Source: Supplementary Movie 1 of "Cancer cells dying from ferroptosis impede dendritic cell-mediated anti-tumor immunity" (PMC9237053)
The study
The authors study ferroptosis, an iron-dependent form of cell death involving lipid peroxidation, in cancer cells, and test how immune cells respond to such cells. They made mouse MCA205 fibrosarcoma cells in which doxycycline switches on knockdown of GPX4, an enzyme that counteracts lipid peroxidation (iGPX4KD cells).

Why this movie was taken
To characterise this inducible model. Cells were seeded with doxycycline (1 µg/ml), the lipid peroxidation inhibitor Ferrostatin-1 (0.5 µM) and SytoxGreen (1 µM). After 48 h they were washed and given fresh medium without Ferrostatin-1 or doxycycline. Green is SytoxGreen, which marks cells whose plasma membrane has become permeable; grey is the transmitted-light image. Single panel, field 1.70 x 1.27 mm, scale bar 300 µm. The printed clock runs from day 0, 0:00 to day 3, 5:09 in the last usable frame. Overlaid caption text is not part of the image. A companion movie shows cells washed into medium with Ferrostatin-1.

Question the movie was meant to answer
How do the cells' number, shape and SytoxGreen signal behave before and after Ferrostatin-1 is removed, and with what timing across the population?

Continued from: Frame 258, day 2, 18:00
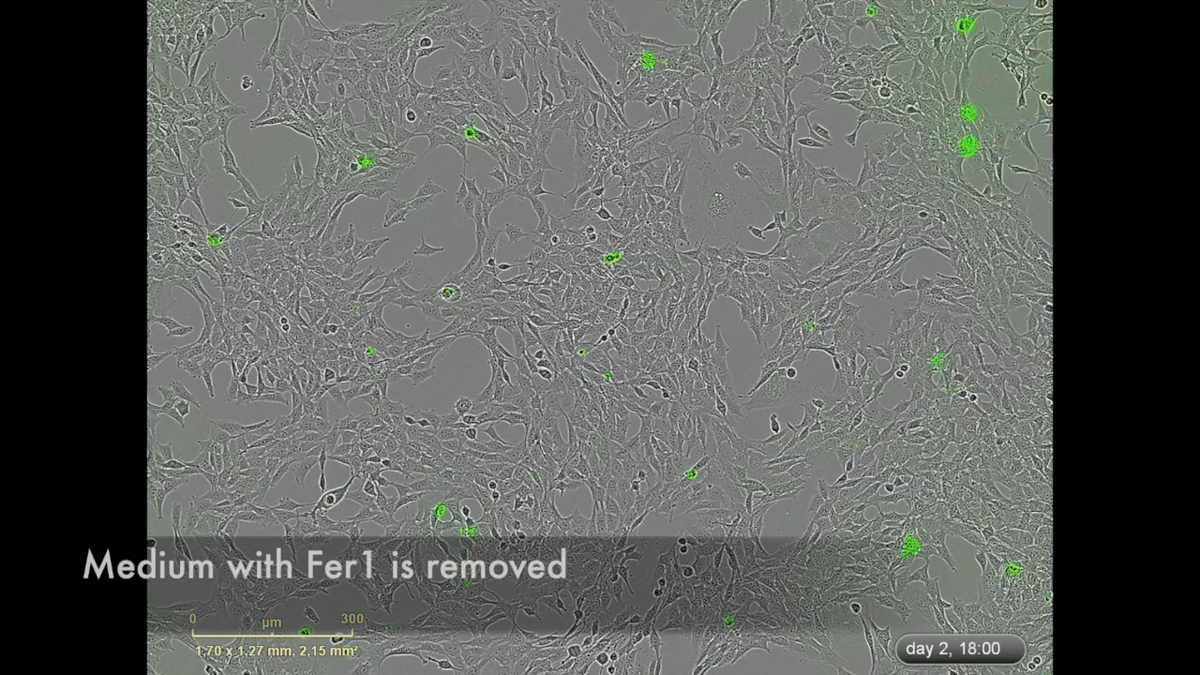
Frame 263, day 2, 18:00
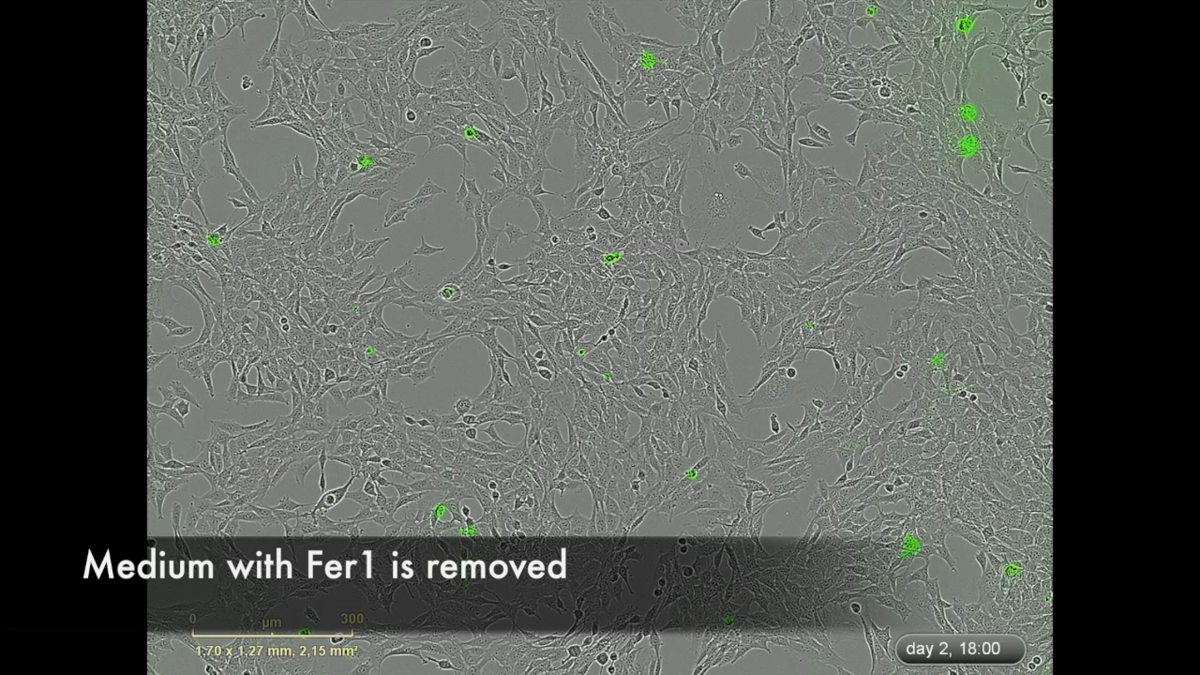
The fibrosarcoma cells show no change because no biological time has passed: the clock stays at day 2, 18:00, and every cell and SytoxGreen-positive body is identical while the removal caption strengthens. The lack of new death here therefore says nothing about how long cells tolerate losing Ferrostatin-1.

This held moment does give the baseline for the washout. Most cells are spread, elongated and SytoxGreen-negative in a dense sheet with open gaps. About twenty sites are labelled, many of them old, granular remains, along with the recently permeabilised sphere beside the central-left gap. If Ferrostatin-1 has been holding back lipid peroxidation in GPX4-depleted cells, intact spread cells should next round or swell and then admit the dye in numbers well above this background. Continued growth would instead suggest enough residual GPX4, or another defence such as FSP1, which regenerates radical-trapping ubiquinol in other cells.

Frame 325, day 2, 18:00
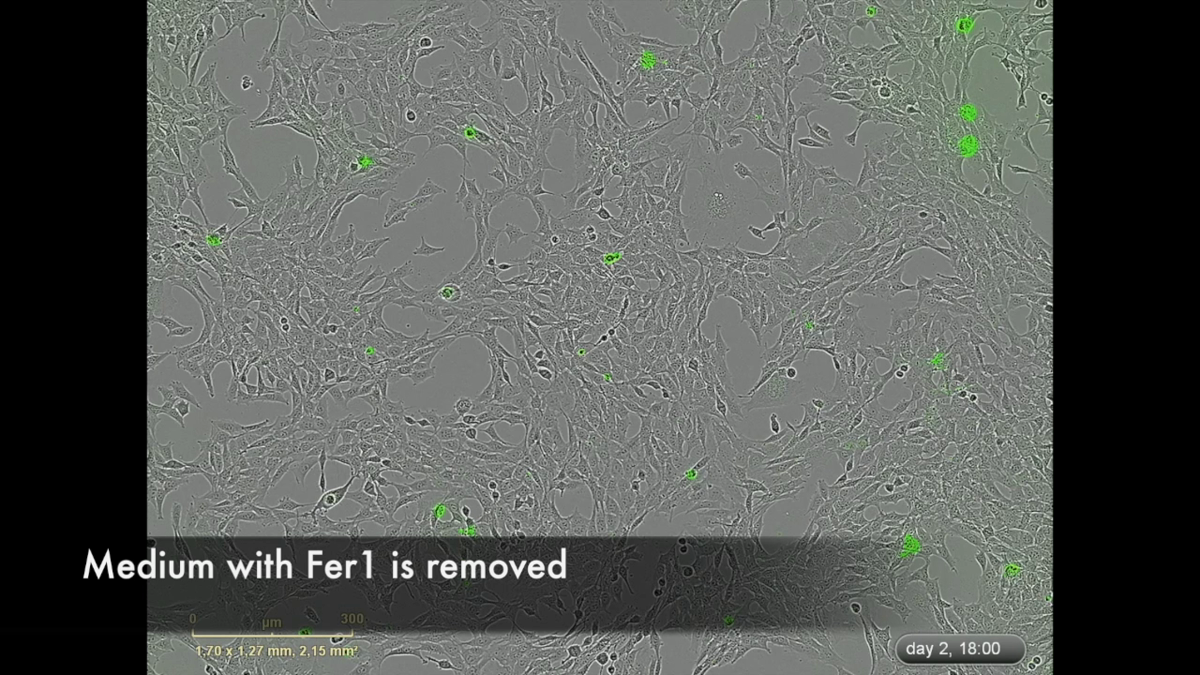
The fibrosarcoma cells are still held at the moment of washout: the clock remains at day 2, 18:00, and every spread cell, round cell and SytoxGreen-positive body is unchanged. No biological time has passed, so this says nothing about how well membranes withstand the loss of Ferrostatin-1, and the baseline of a largely SytoxGreen-negative sheet still stands.

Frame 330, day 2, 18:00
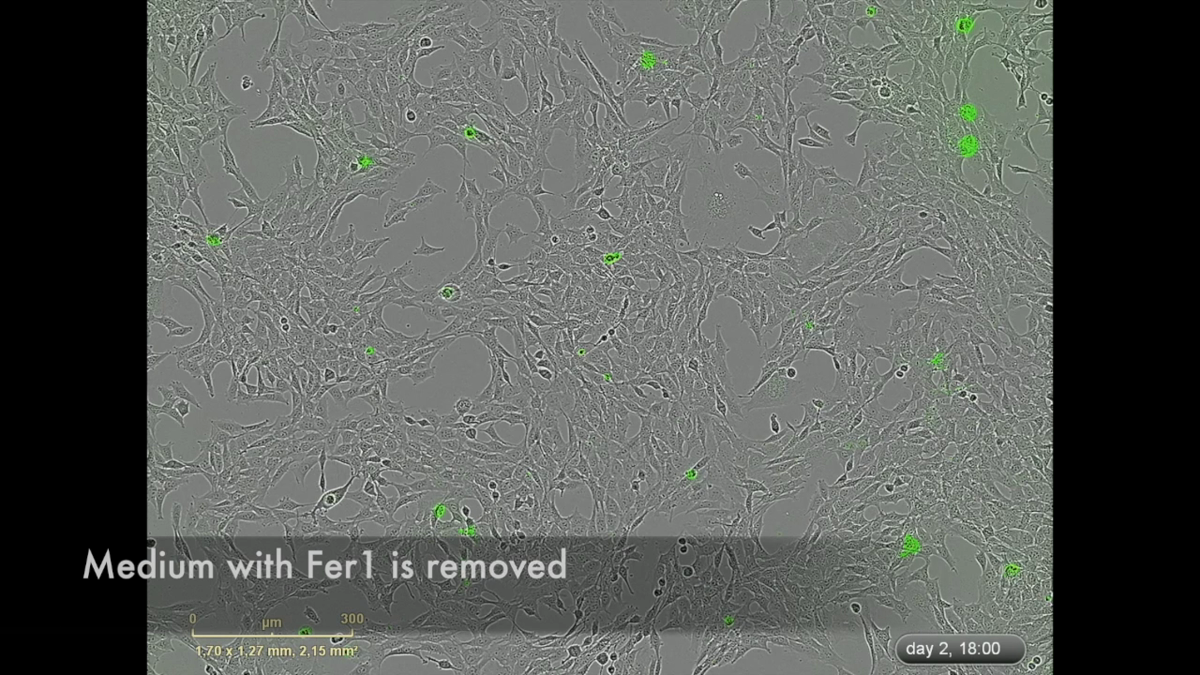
The fibrosarcoma cells are still at the moment of washout: the clock stays at day 2, 18:00, and every spread cell, round cell and SytoxGreen-positive body keeps its place and shape while only the caption fades. With no biological time elapsed, the unchanged SytoxGreen signal cannot be read as resistance to losing Ferrostatin-1, and the timing of any response has to be counted from the next advance of the clock.

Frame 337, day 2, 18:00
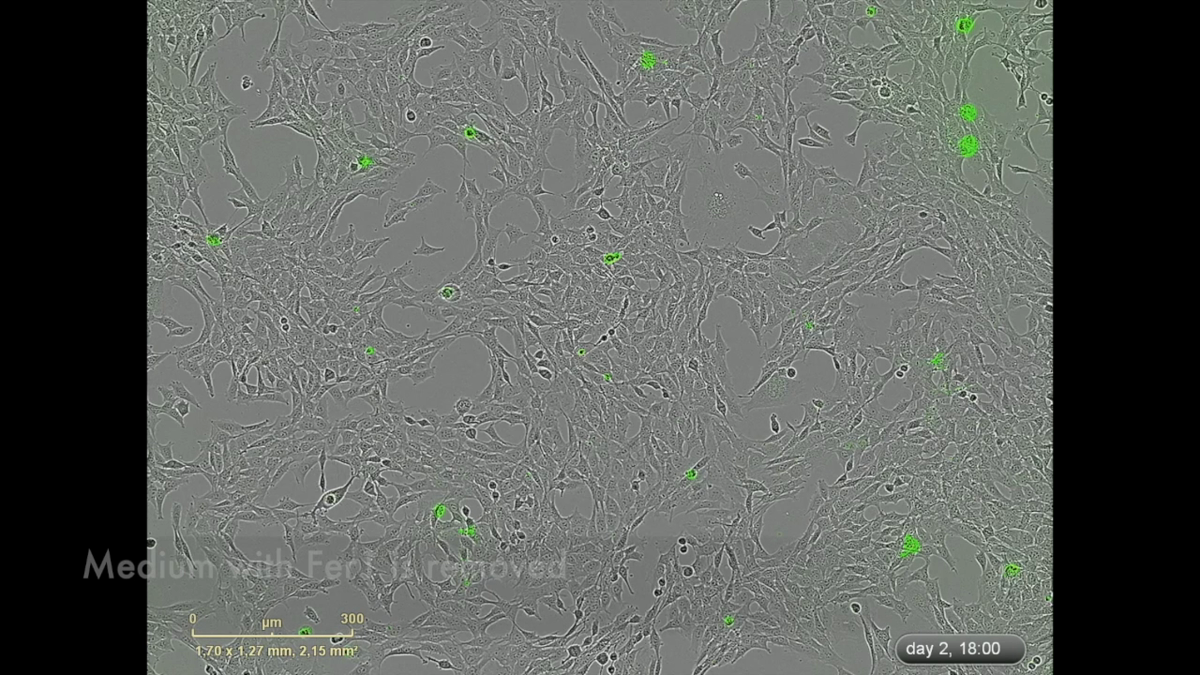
The fibrosarcoma cells have not moved on from the moment of washout: the clock still reads day 2, 18:00, and the spread sheet, the scattered round cells and every SytoxGreen-positive body, including the permeabilised sphere beside the central-left gap, are the same as before while the caption fades almost completely. Because no biological time has passed, this stillness is not evidence that the membranes tolerate losing Ferrostatin-1, and the largely SytoxGreen-negative sheet remains the baseline for whatever follows.

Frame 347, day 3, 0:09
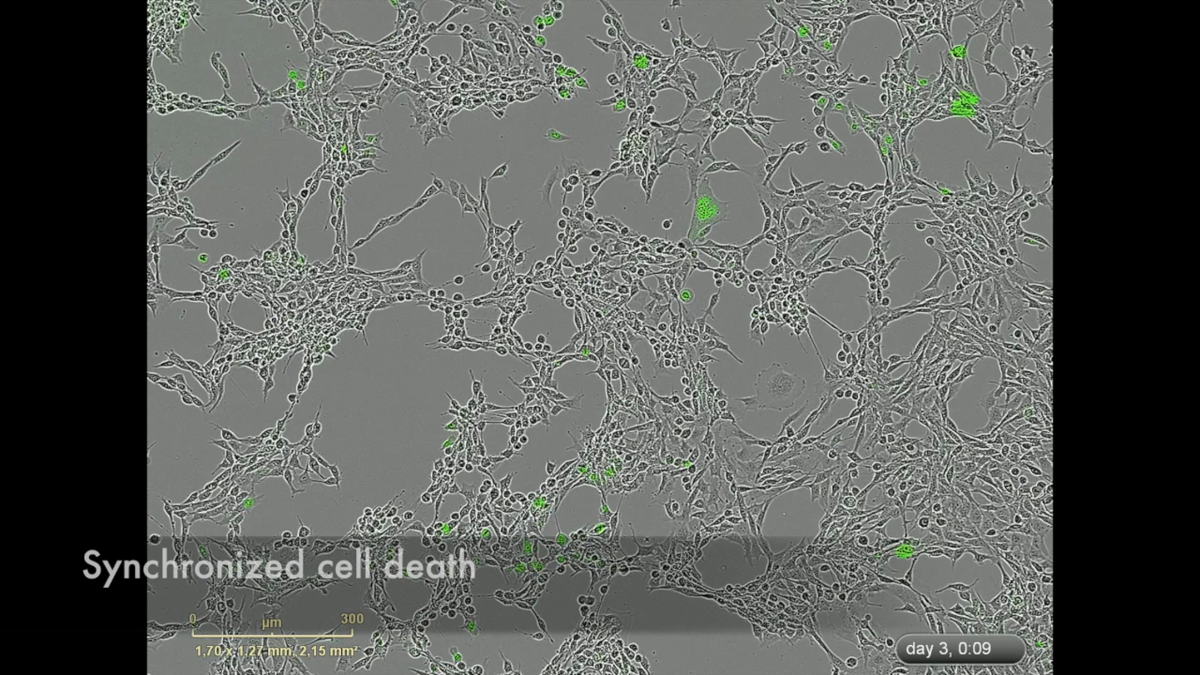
The fibrosarcoma cells are now losing their spread shape together, at most six hours after Ferrostatin-1 removal. By 23:09, the first image after a five-hour gap, the sheet had broken into strands with wide gaps and detected round cells had risen from about 26 to 125. Over the following hour more flat cells shorten into spindles or dark, bright-rimmed balls, while many on the right stay spread.

The companion well, washed but given Ferrostatin-1 again, shows what washing alone does: its sheet also has wide gaps and many round cells at 21:09, but by 23:09 most have re-spread. The gaps here may thus be washing damage, whereas persistent rounding and retraction mark the loss of Ferrostatin-1. The removal itself probably fell between 18:00 and 21:09.

SytoxGreen-positive bodies roughly double to about 40, mainly in the lower centre, but most rounded cells still exclude it, so shape usually fails before the membrane. An exception is a very large flat cell near the upper centre, which goes from faint to strong labelling while still spread; a second giant cell, right of centre, loses its faint granular signal. Unchecked lipid peroxidation is probably disturbing ion balance and adhesion before larger leaks open.

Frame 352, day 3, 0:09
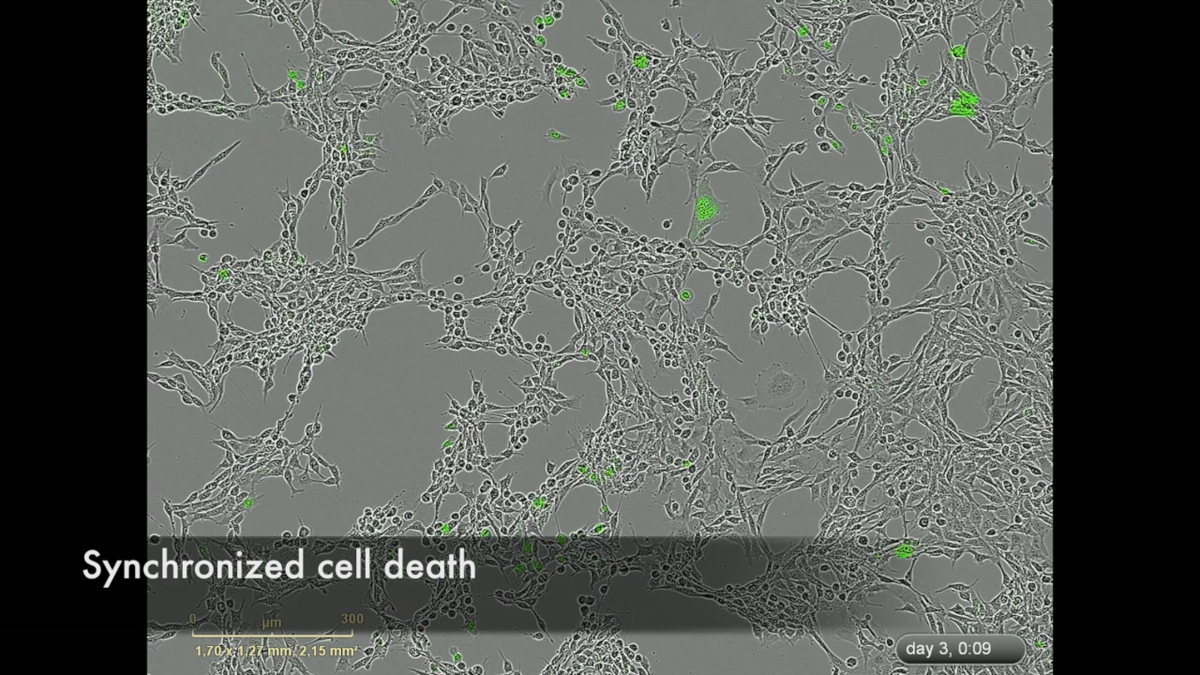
The fibrosarcoma cells have not advanced. The clock is held at day 3, 0:09, and each rounded cell, retracting strand and SytoxGreen-positive body is unchanged while the caption strengthens, so the lack of new dye entry says nothing about how long rounded cells keep their membranes sealed.

The held moment does show the population partway through its response, at most six hours after Ferrostatin-1 removal. Dark, bright-rimmed balls crowd the strands through the centre and lower centre, mostly SytoxGreen-negative, while many cells on the right remain spread. If these balls are in early ferroptosis, with lipid peroxides building up before large leaks open, they should become labelled in large numbers once the clock moves, and the spread cells on the right should follow. Re-spreading, as seen in the companion well within two hours of its disruption, would instead point to recoverable wash stress.

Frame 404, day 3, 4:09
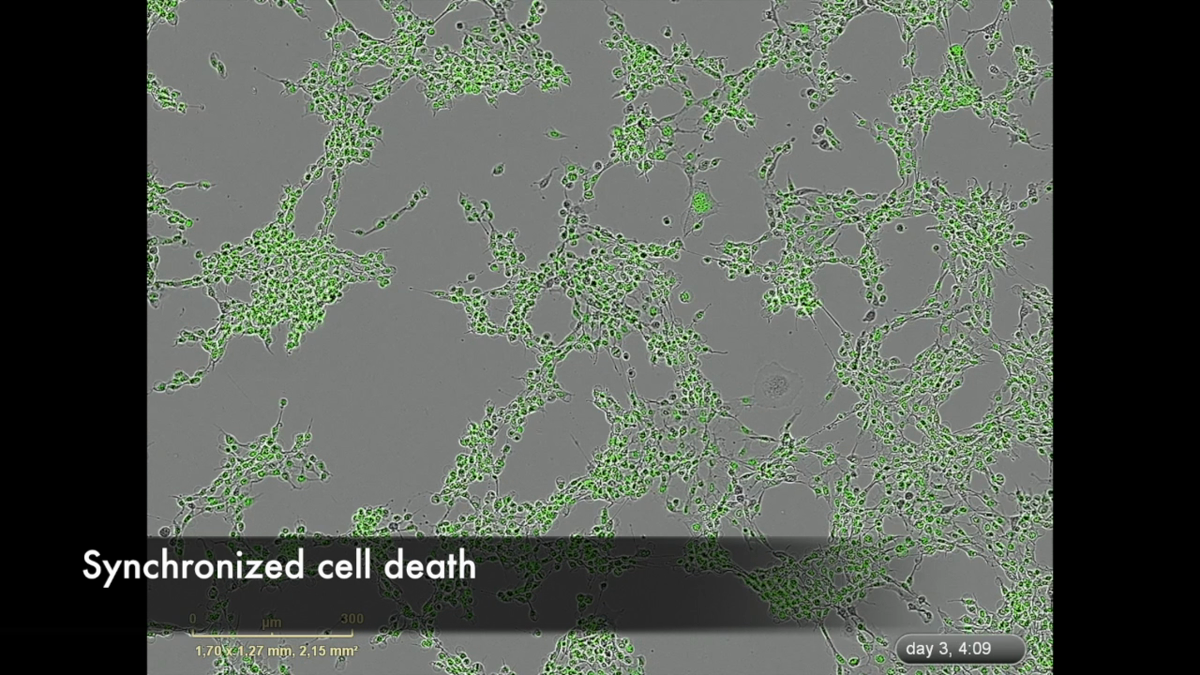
The fibrosarcoma cells now die almost together: most membranes fail within about two hours, 4 to 9 h after Ferrostatin-1 removal. Detected SytoxGreen bodies rise from about 40 at 0:09 to 160 at 1:09, 400 at 2:09 and 460 at 3:09, then stop rising. Clear, rounded balloons of membrane swell from many cells as they become labelled, as described in other ferroptotic cells (PMC10987646), where water entry through disturbed ion balance precedes dye entry. Balls become labelled rather than re-spreading, unlike the companion well with Ferrostatin-1, whose cells regrow with no rise in label. Many cells on the right admit dye while elongated, so full rounding is not required.

Lipid peroxides have probably passed a shared threshold once radical trapping and GPX4 both fell short. Regions reach half their final label within about 45 minutes of one another, the lower right last. A single ferroptotic wave at the 5.5 µm/min reported elsewhere (PMC11639682) would need about five hours to cross this field, so many cells or foci must fail independently; short-range spread between neighbours remains possible.

Strands keep contracting and one bridge on the left snaps, but after 3:09 the remains hardly move. One giant flat cell right of centre stays unlabelled.

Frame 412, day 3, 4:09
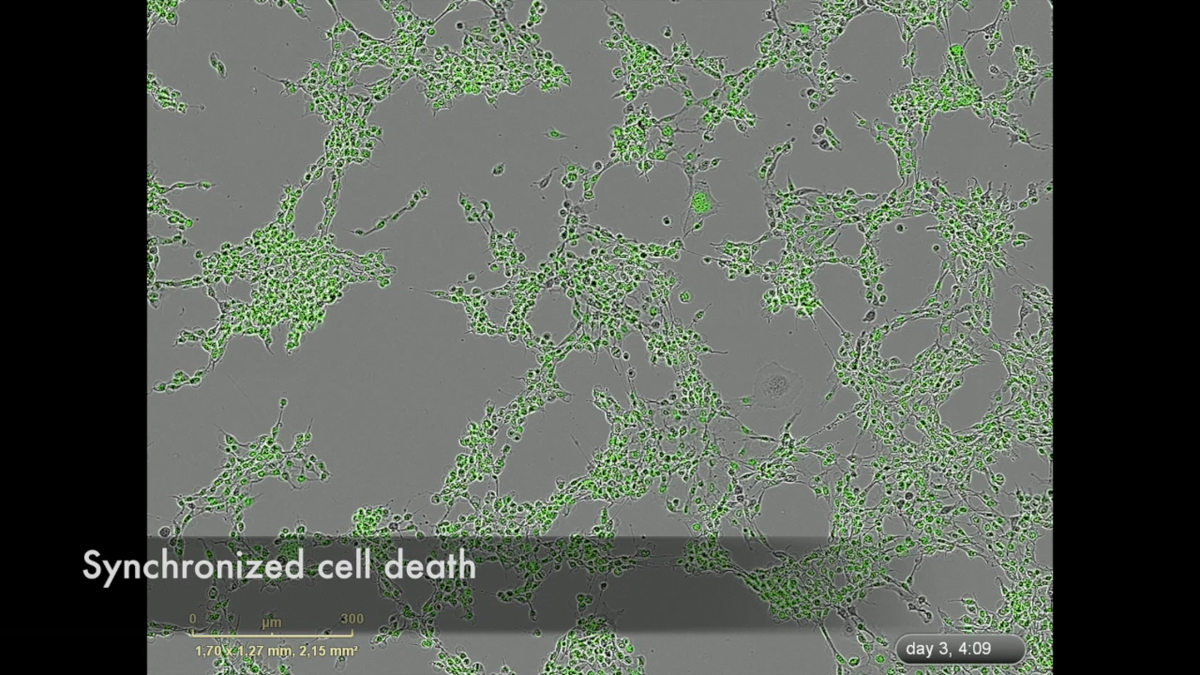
The fibrosarcoma cells show no further change because no biological time has passed. The clock is held at day 3, 4:09, and each SytoxGreen-positive body and contracted strand keeps its place while the caption fades, so this stillness cannot show that death is complete.

The held moment does give the state of the population 7 to 10 h after Ferrostatin-1 removal. SytoxGreen labels cells in almost every strand and cluster, including those emerging from under the caption, so membrane failure is not confined to one region. Most remains are still attached and joined in strands, which means that permeabilised cells have not simply detached.

A few dark, round cells and the giant flat cell right of centre still lack clear label. They may be late or better-protected survivors, but weak dye signal is also possible, so their survival is provisional.

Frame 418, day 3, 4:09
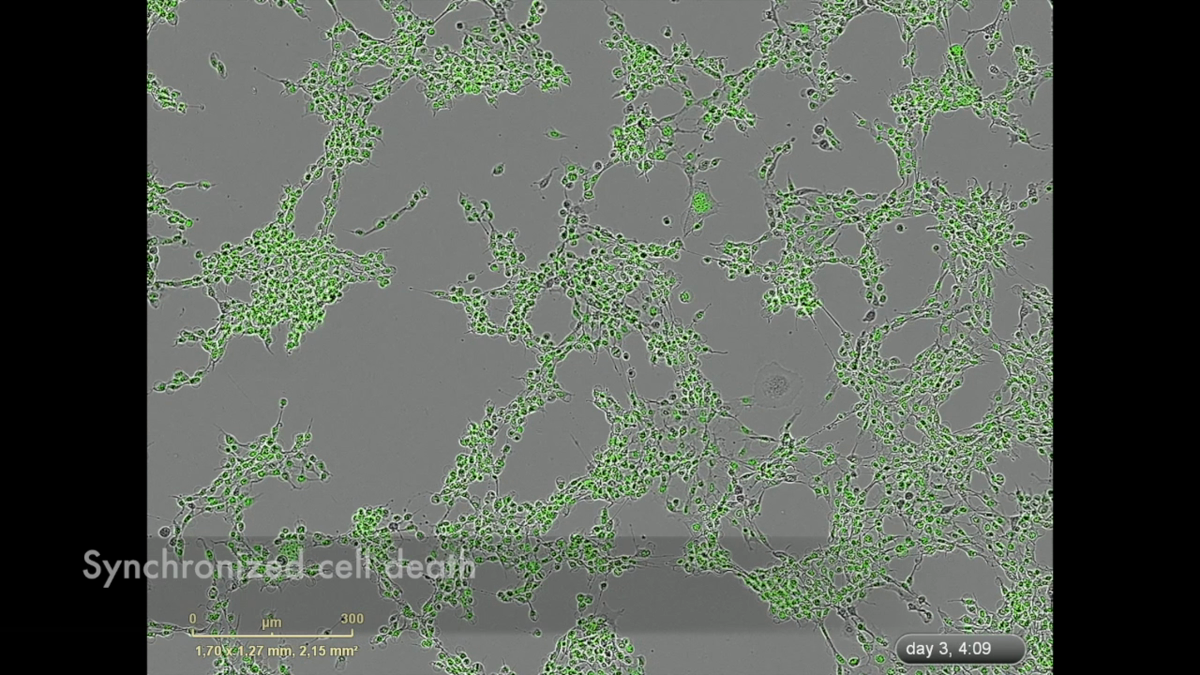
The fibrosarcoma cells show no further response because no biological time has passed: the clock is still held at day 3, 4:09, and the contracted strands and SytoxGreen-positive bodies are unchanged while the caption fades. The unlabelled cells therefore gain no extra evidence of survival from this interval.

The held state does allow one comparison. Two giant, flat cells have ended differently: the one near the upper centre carries strong SytoxGreen in a lobed central mass, probably an enlarged or multiple nucleus, while the one right of centre has a granular centre without clear label. Large size and spreading alone therefore do not guarantee protection from membrane failure. The unlabelled cell might retain more GPX4 or another antioxidant defence, or might have lost stainable nucleic acid, and this image cannot separate those possibilities.

